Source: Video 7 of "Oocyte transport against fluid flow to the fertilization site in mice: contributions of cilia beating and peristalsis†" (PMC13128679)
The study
The author exposes the oviduct of anaesthetised, hormone-primed ICR mice (10–11 h after hCG), keeps it in a chamber of circulating 37°C buffer, and films how a cumulus-oocyte complex (COC) behaves inside it. Oviduct muscle contraction or cilia beating is blocked separately to test what each contributes.

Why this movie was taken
It is the extended-inhibition experiment. Nicardipine (20 µM), used to stop oviduct peristalsis, was circulated in the chamber for about 1 h; a donor COC, fixed in glutaraldehyde and stained with hematoxylin so that it shows as a dark spot through the oviduct wall, was placed on the fimbria. The view is a single colour view of the intact oviduct from outside. On-screen labels mark the COC (dashed outline) and the lower ampulla, the fertilization site. Playback is marked 1× speed at the start and 4× speed at the end. No clock or scale bar is visible in the frames supplied.

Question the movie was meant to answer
After prolonged nicardipine treatment, how does the COC behave within the oviduct over time, and where is it relative to the lower ampulla?

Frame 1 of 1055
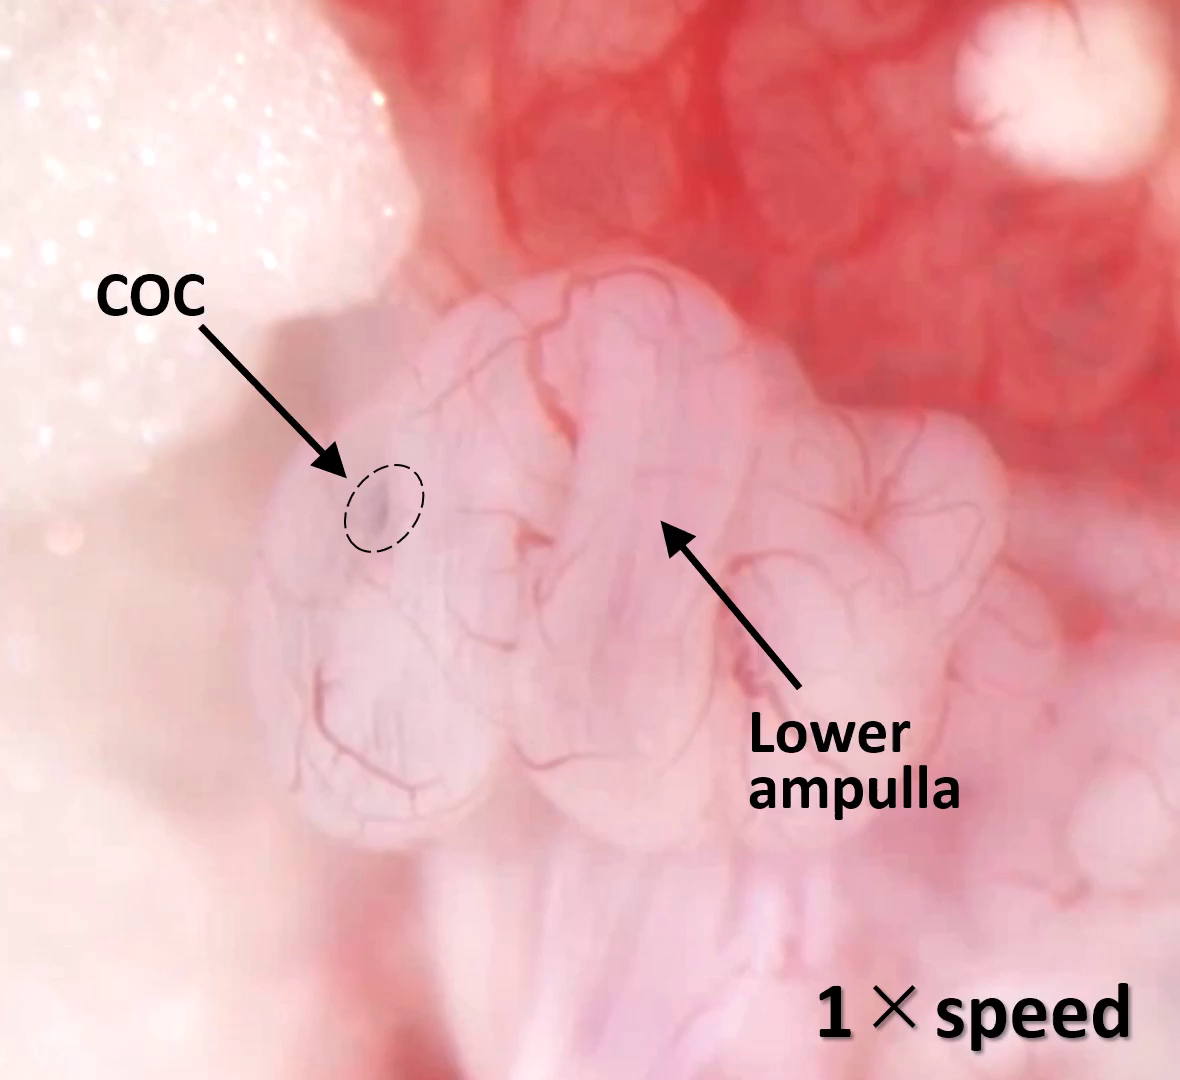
The mouse oviduct is a coiled muscular tube that collects the ovulated cumulus-oocyte complex (COC) at the fimbria and delivers it to the lower ampulla, where fertilization takes place. Two motors could drive that trip: multiciliated epithelial cells lining the mucosal folds, and smooth muscle in the wall, whose contractions squeeze and shuttle the contents. Nicardipine blocks the L-type calcium channels that smooth muscle needs to contract, and ciliary beating is not expected to depend on them directly. About an hour of the drug should therefore leave mainly cilia, plus any fluid flow they drive. The COC is fixed, so it cannot move itself and acts as a passive tracer, although fixation may change how its matrix grips the cilia.

The COC has already passed from the fimbria into the tube: its hematoxylin stain shows faintly through the wall of a coil beside the lower ampulla, so it has entered but not reached the fertilization site. The lower ampulla shows no dark mass, and its lengthwise streaks are probably mucosal folds seen through a thin wall. Blood fills the surface vessels, and no coil shows an obvious constriction ring. That fits relaxed muscle, but one frame cannot show whether peristalsis has stopped; only later frames can test that.

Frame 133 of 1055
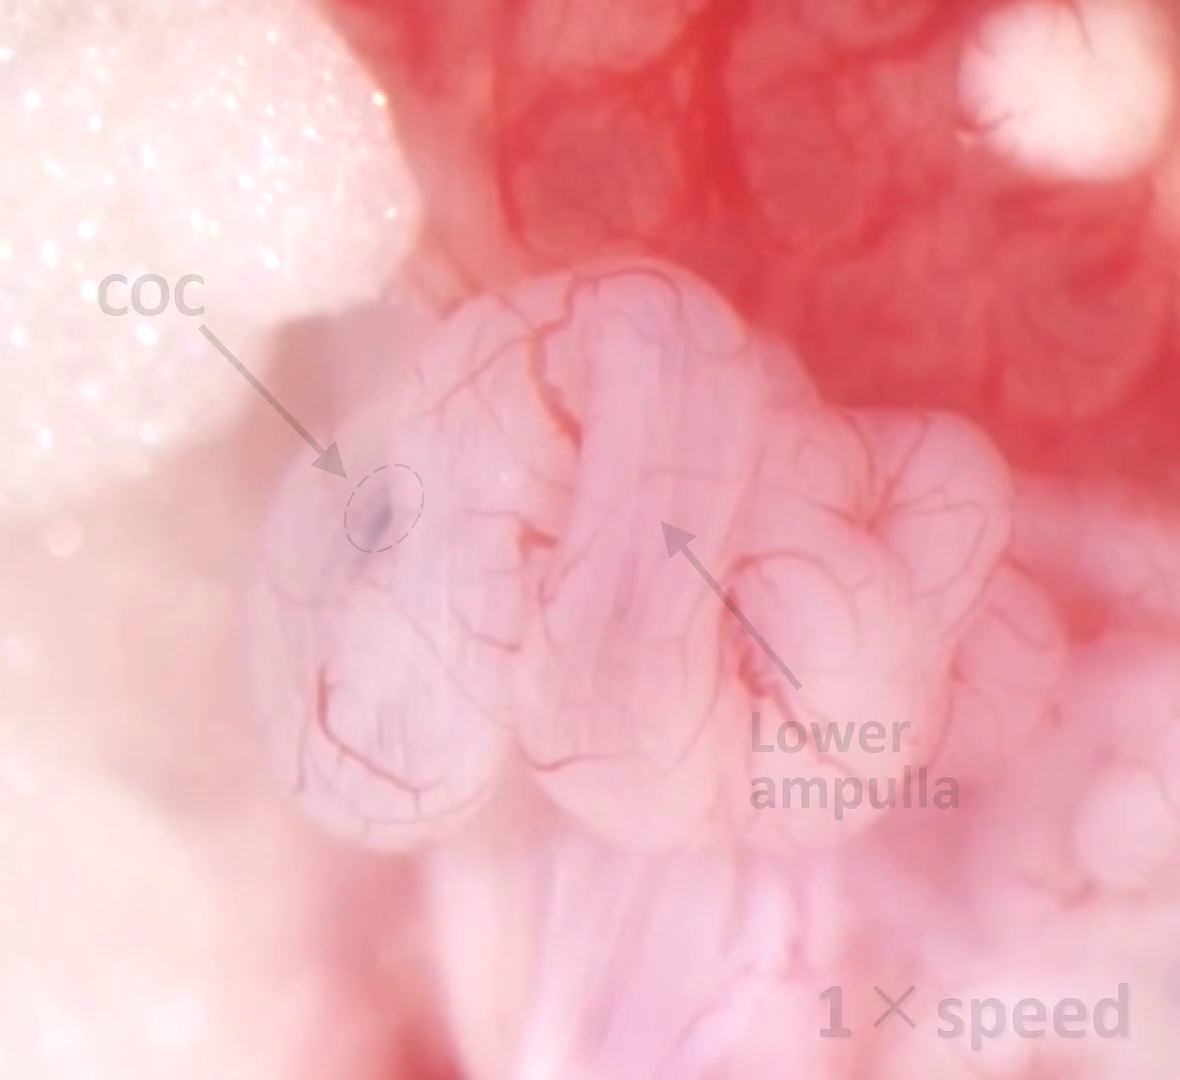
The COC stays in the same coil next to the lower ampulla, with no clear advance toward the fertilization site. The coils and surface vessels also keep nearly the same arrangement, and no constriction ring appears. This fits muscle quieted by nicardipine, but it is weak evidence: the labelled opening looks like a held image, so its stillness cannot show that peristalsis has stopped.

The COC now stands out as a compact dark body, slightly elongated along the tube. Its added contrast comes with a sharper view of the whole tissue as the labels fade, so it need not mean the COC has moved closer to the wall. Fine lengthwise streaks in the same coil are probably mucosal folds, and the COC may lie along them, in contact with ciliated epithelium. Whether cilia can carry it onward without muscle remains open.

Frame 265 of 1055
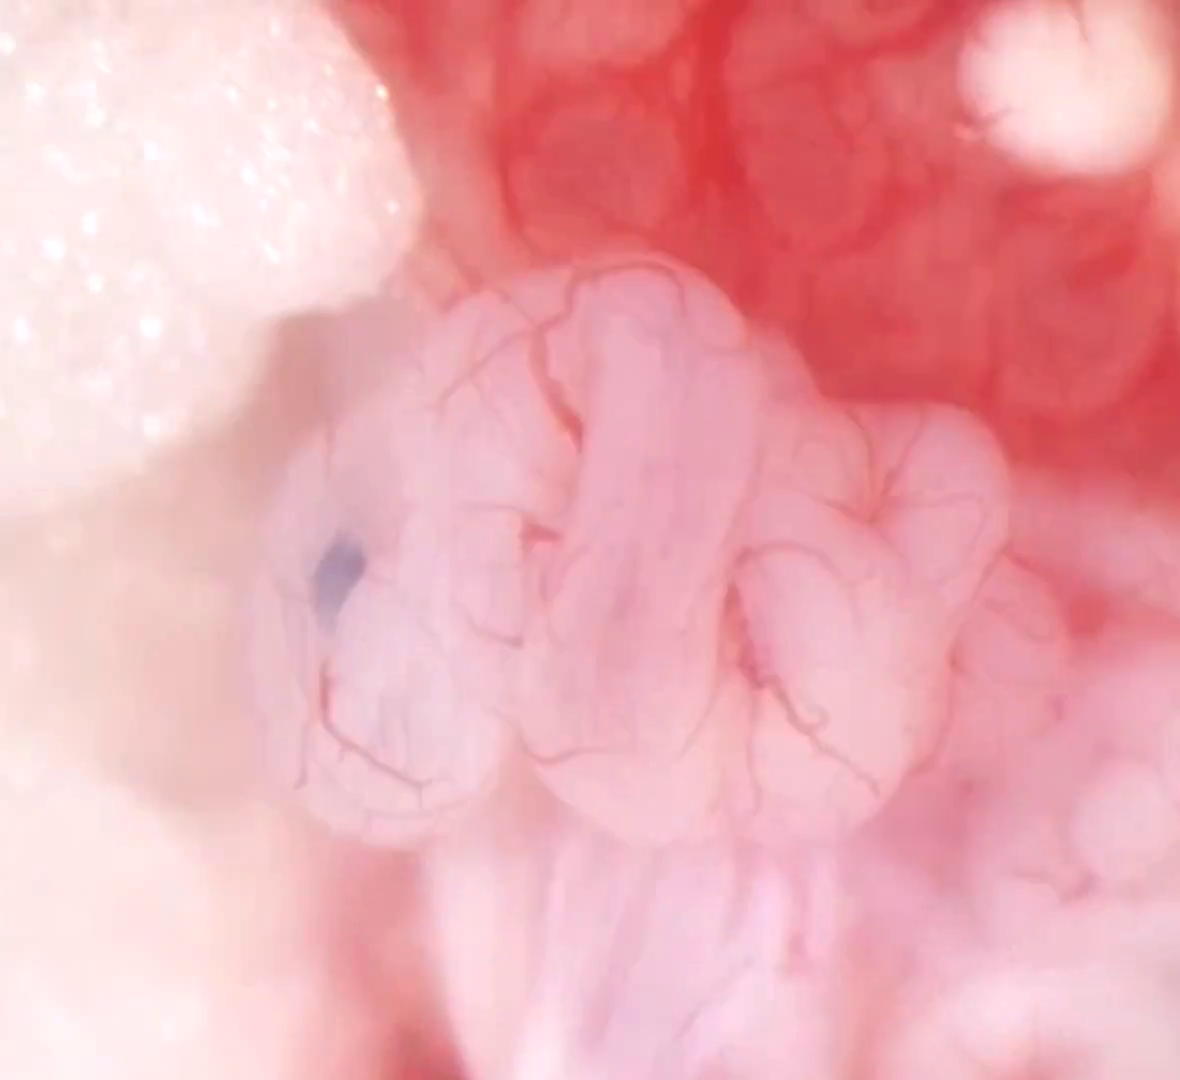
The COC is now moving along the oviduct with no visible squeeze from the wall, which fits transport by ciliated epithelium while nicardipine quiets the muscle. Measured against the branched vessel on the same coil, it slides forward by about half its length, slips back by about a fifth, then advances again and overtakes its first peak. The net gain is roughly two-thirds of a COC length. Even this early, then, it does not travel steadily: something returns it part of the way. No constriction ring accompanies either direction. Ciliary pull working against fluid flow or elastic resistance from the folds could give this, and weak residual contraction is not excluded.

The whole organ jolts about once every 34 frames, and the fat beside it moves too. So regular a rhythm, shared with neighbouring tissue and leaving the coils' shape unchanged, is probably the mouse breathing rather than peristalsis.

The COC also looks broader and darker, though nearby vessels are no sharper, so it has probably emerged from behind a fold or come closer to the wall. By the end its leading end tapers, perhaps because the narrow spaces between folds shape it or because it has turned. It has not reached the lower ampulla.

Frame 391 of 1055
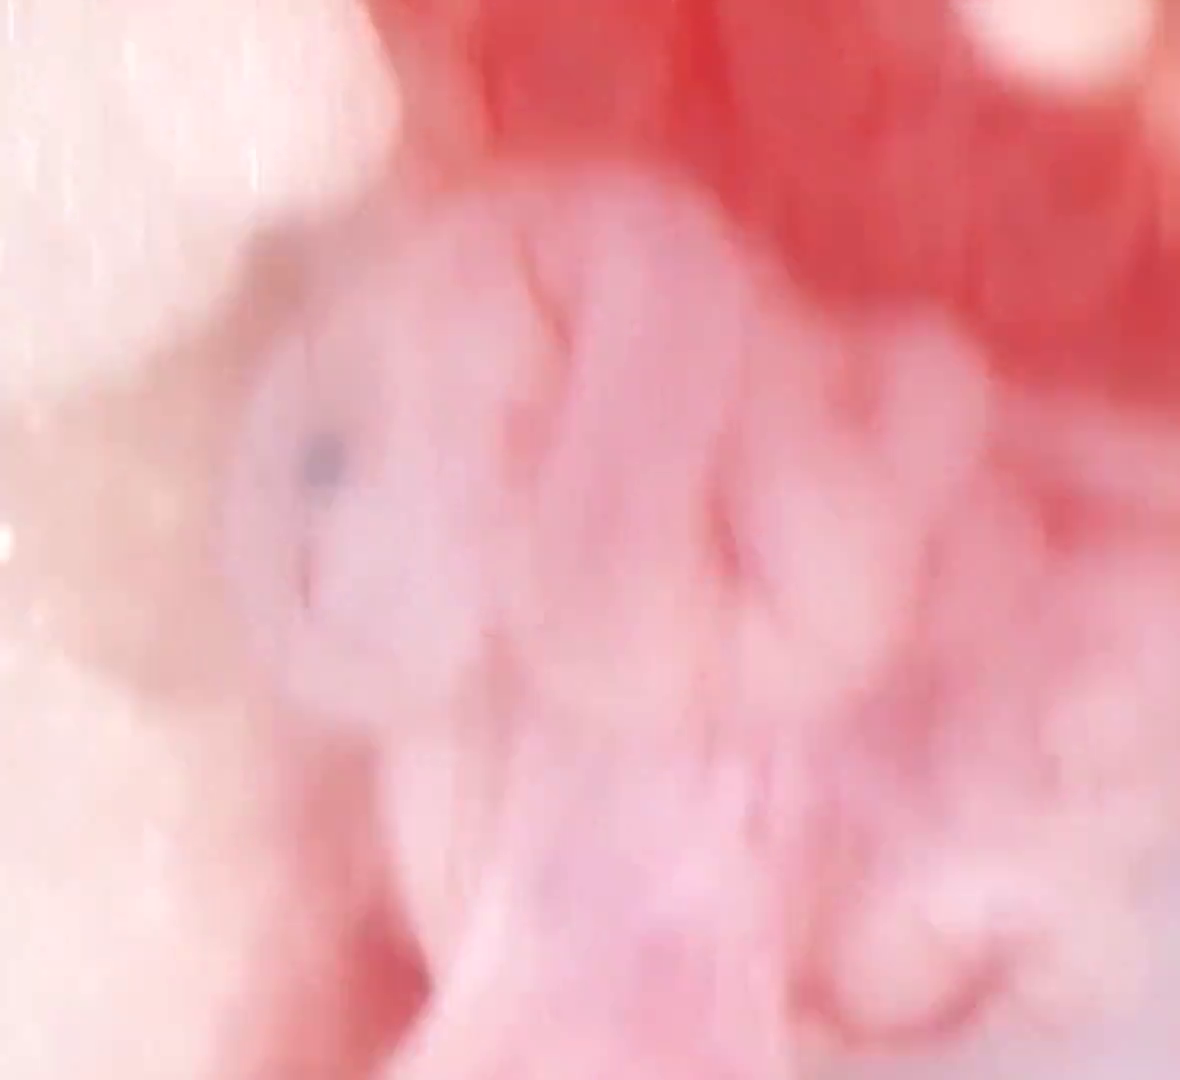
The COC makes almost no net progress, because its forward and backward movements now nearly cancel. Relative to the branched vessel it creeps forward by about a tenth of its length, slides back by about a sixth, recovers that distance, and slides back again as the interval ends. The small shuttling seen earlier therefore continues, short of the lower ampulla. Ciliary traction may be just balanced here by an opposing push, such as fluid flow toward the ovary or elastic mucosal folds; fixation could add friction by stiffening the COC's matrix. Cilia cannot be seen, so neither their beating nor their failure is shown.

The oviduct jolts four times at the same regular spacing of about 34 frames, recovering after each of the first three, with the fourth still under way. Coils, vessels, COC and neighbouring fat move largely together, and no constriction travels along the tube. This rhythm fits breathing of the anaesthetised mouse rather than peristalsis. The COC's smaller, paler look now comes from motion blur and defocus, not movement deeper into the tube.

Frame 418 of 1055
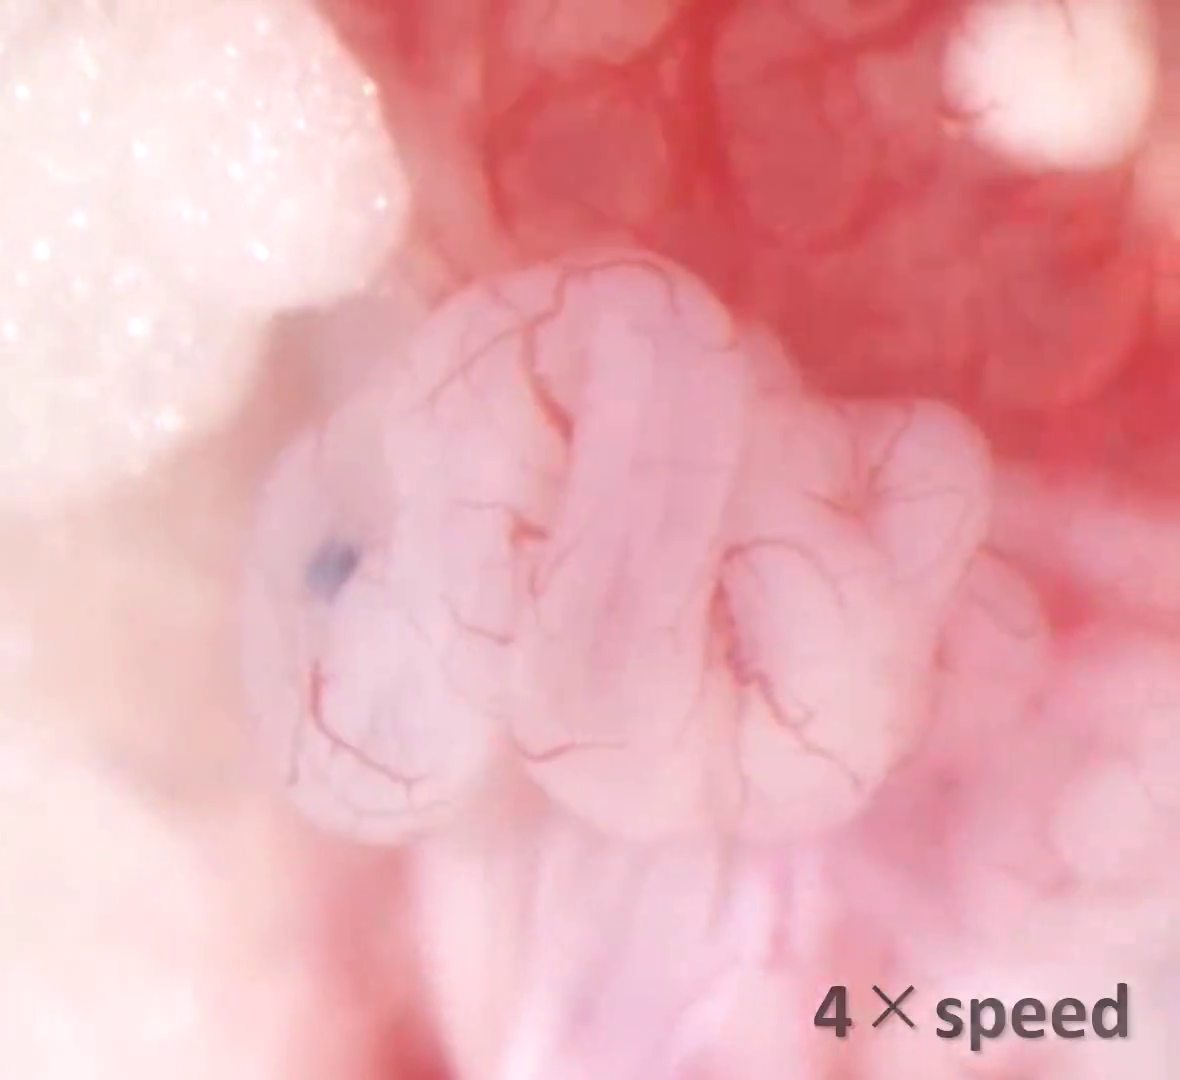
The COC stays in its coil, short of the lower ampulla, with a gap of more than half its own length to the branched vessel. The oviduct drops back from the latest jolt within a few frames, with its bends and vessels in their former arrangement, and the COC is left slightly behind the most forward point it had reached before the jolt. This full recovery of the tube supports breathing, which lifts the whole organ, over peristalsis, which would narrow the tube and push its contents along it. The COC's dark outline also returns with focus, so its brief paling was optical.

With the oviduct steady, no constriction passes along the coils and the COC makes no clear advance. Its outline ends slightly broader and more oblique, perhaps because it is turning or settling between mucosal folds, but this is too small to count as transport. Cilia may still be beating against it without a net result. Playback now switches to 4× speed, so slow ciliary creep should become easier to detect, and any apparent speed must be divided by four.

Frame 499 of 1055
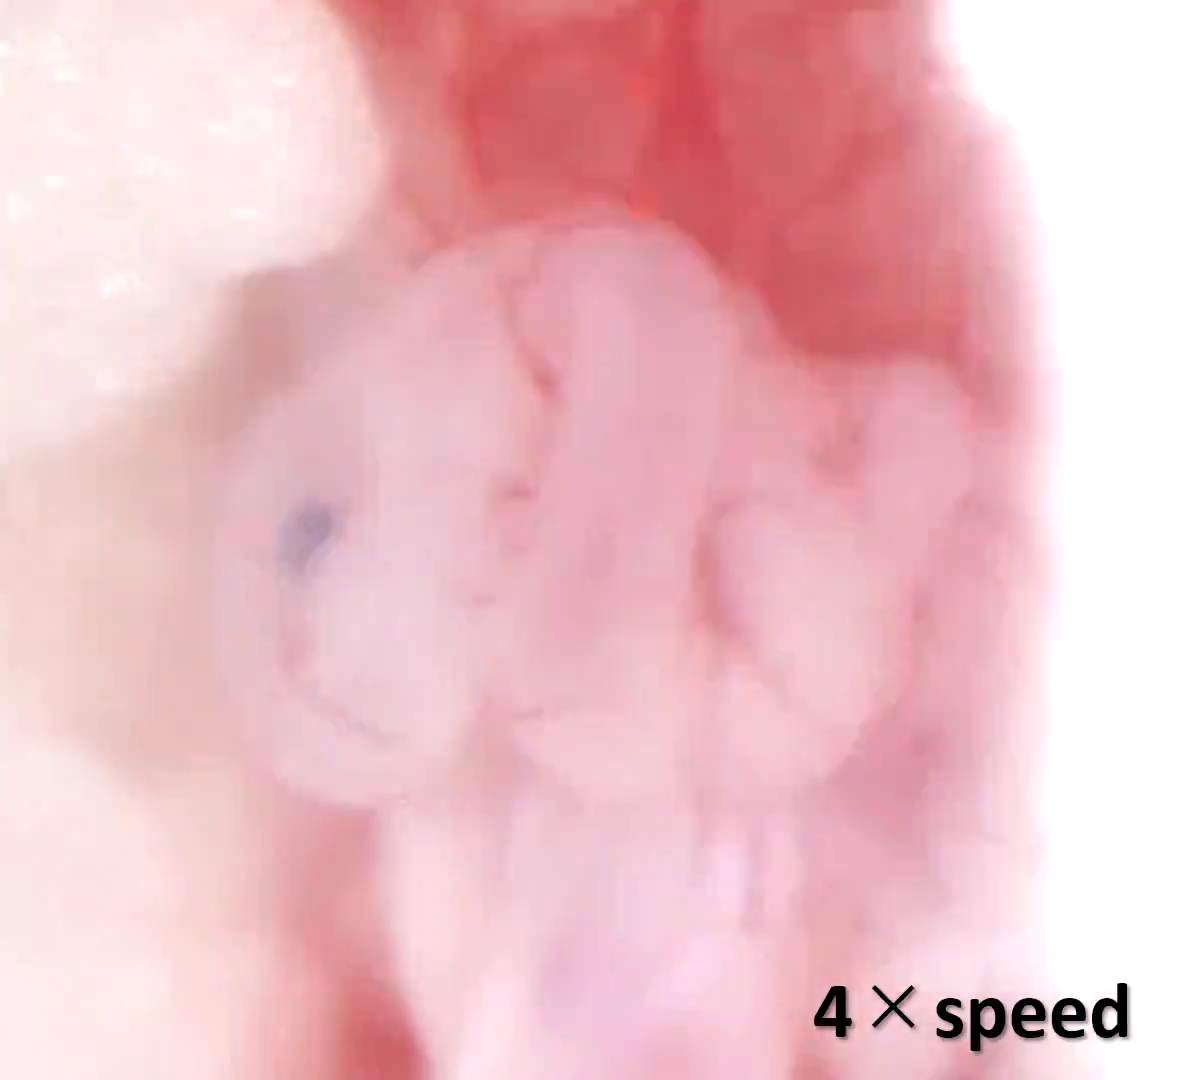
The COC again moves both ways without net progress toward the lower ampulla, even though each frame now spans four times as much real time. It advances in two uneven surges, gaining about a third of its length toward the branched vessel, then gives most of that back. Its trailing edge shifts with its leading edge, so the whole COC is travelling along the coil and not merely changing outline. Ciliated epithelium may carry it forward until resistance, fluid backflow or recoil from the folds returns it; cilia themselves are not visible, so this is not proof of ciliary beating.

The oviduct is displaced repeatedly, about every eight frames once the jolts become strong, and the last is still under way. That is one quarter of the earlier spacing, as the 4× playback predicts for a constant body rhythm, so breathing remains the best reading. Coils and vessels return to the same arrangement between jolts and the COC's blur now is optical. When the oviduct is steady, no constriction travels along it, adding support for suppressed peristalsis, while the lower ampulla still shows no COC.

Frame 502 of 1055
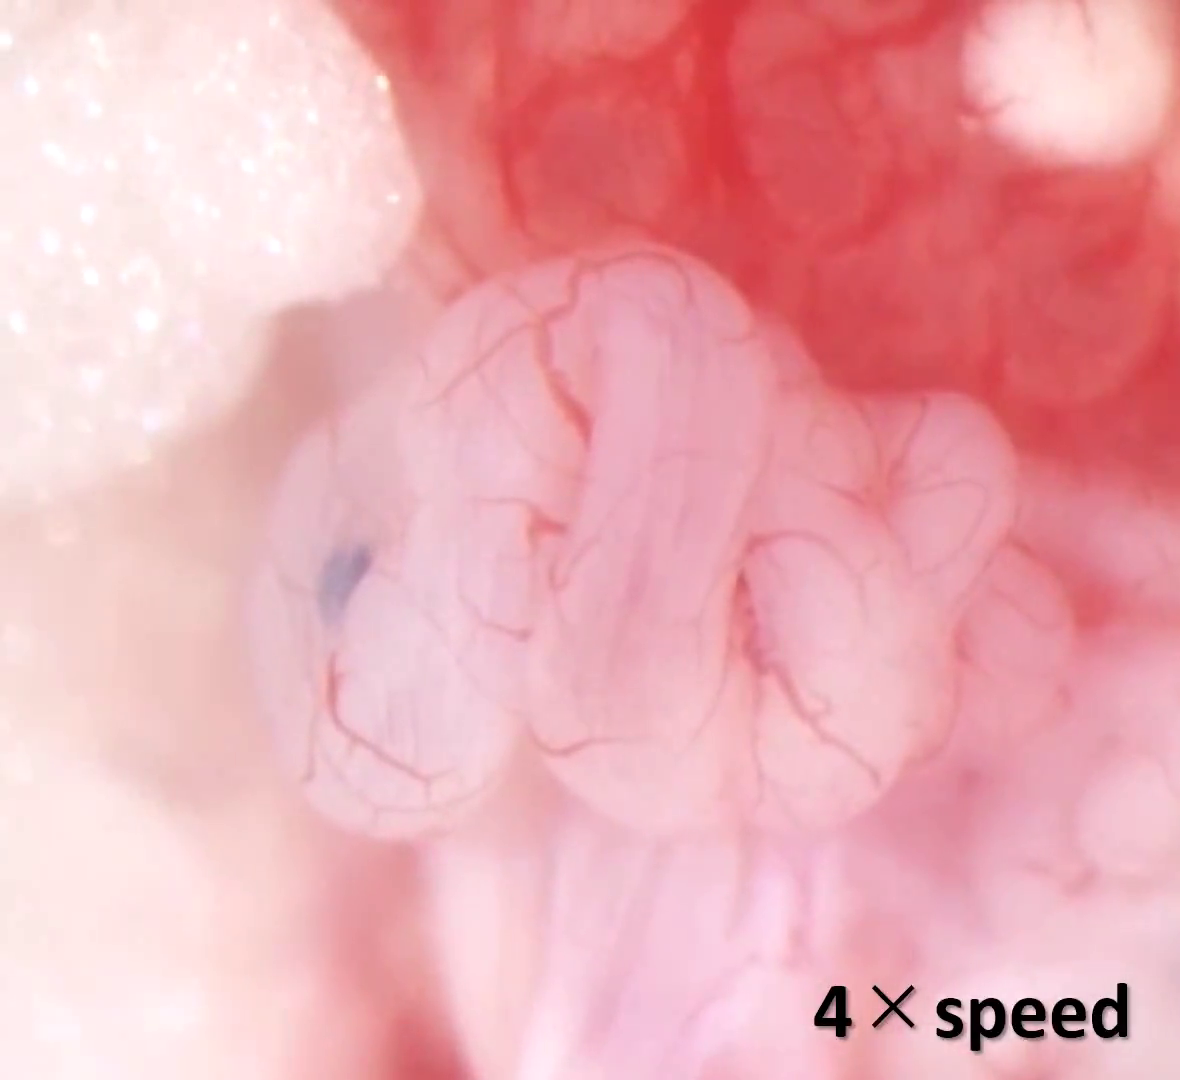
The oviduct falls back from its latest displacement, and the COC stays lodged in its coil just beside the branched vessel. The recovery is abrupt: most of it happens within a single frame, even allowing for the 4× playback. The coils, the COC and the surrounding tissue come back together, with no coil narrowed or widened. Smooth muscle usually contracts and relaxes more gradually and reshapes the tube locally, so this looks like the body carrying the whole organ, probably with a breath, and supports the earlier reading.

The COC's spacing from the vessel is nearly the same before and after, so the jolt neither frees it nor pushes it along. Its oblique, tapered outline also persists, which fits a mass held between mucosal folds, although the folds around it cannot be resolved. The lower ampulla still shows no dark mass. This interval is too short to test slow ciliary transport.

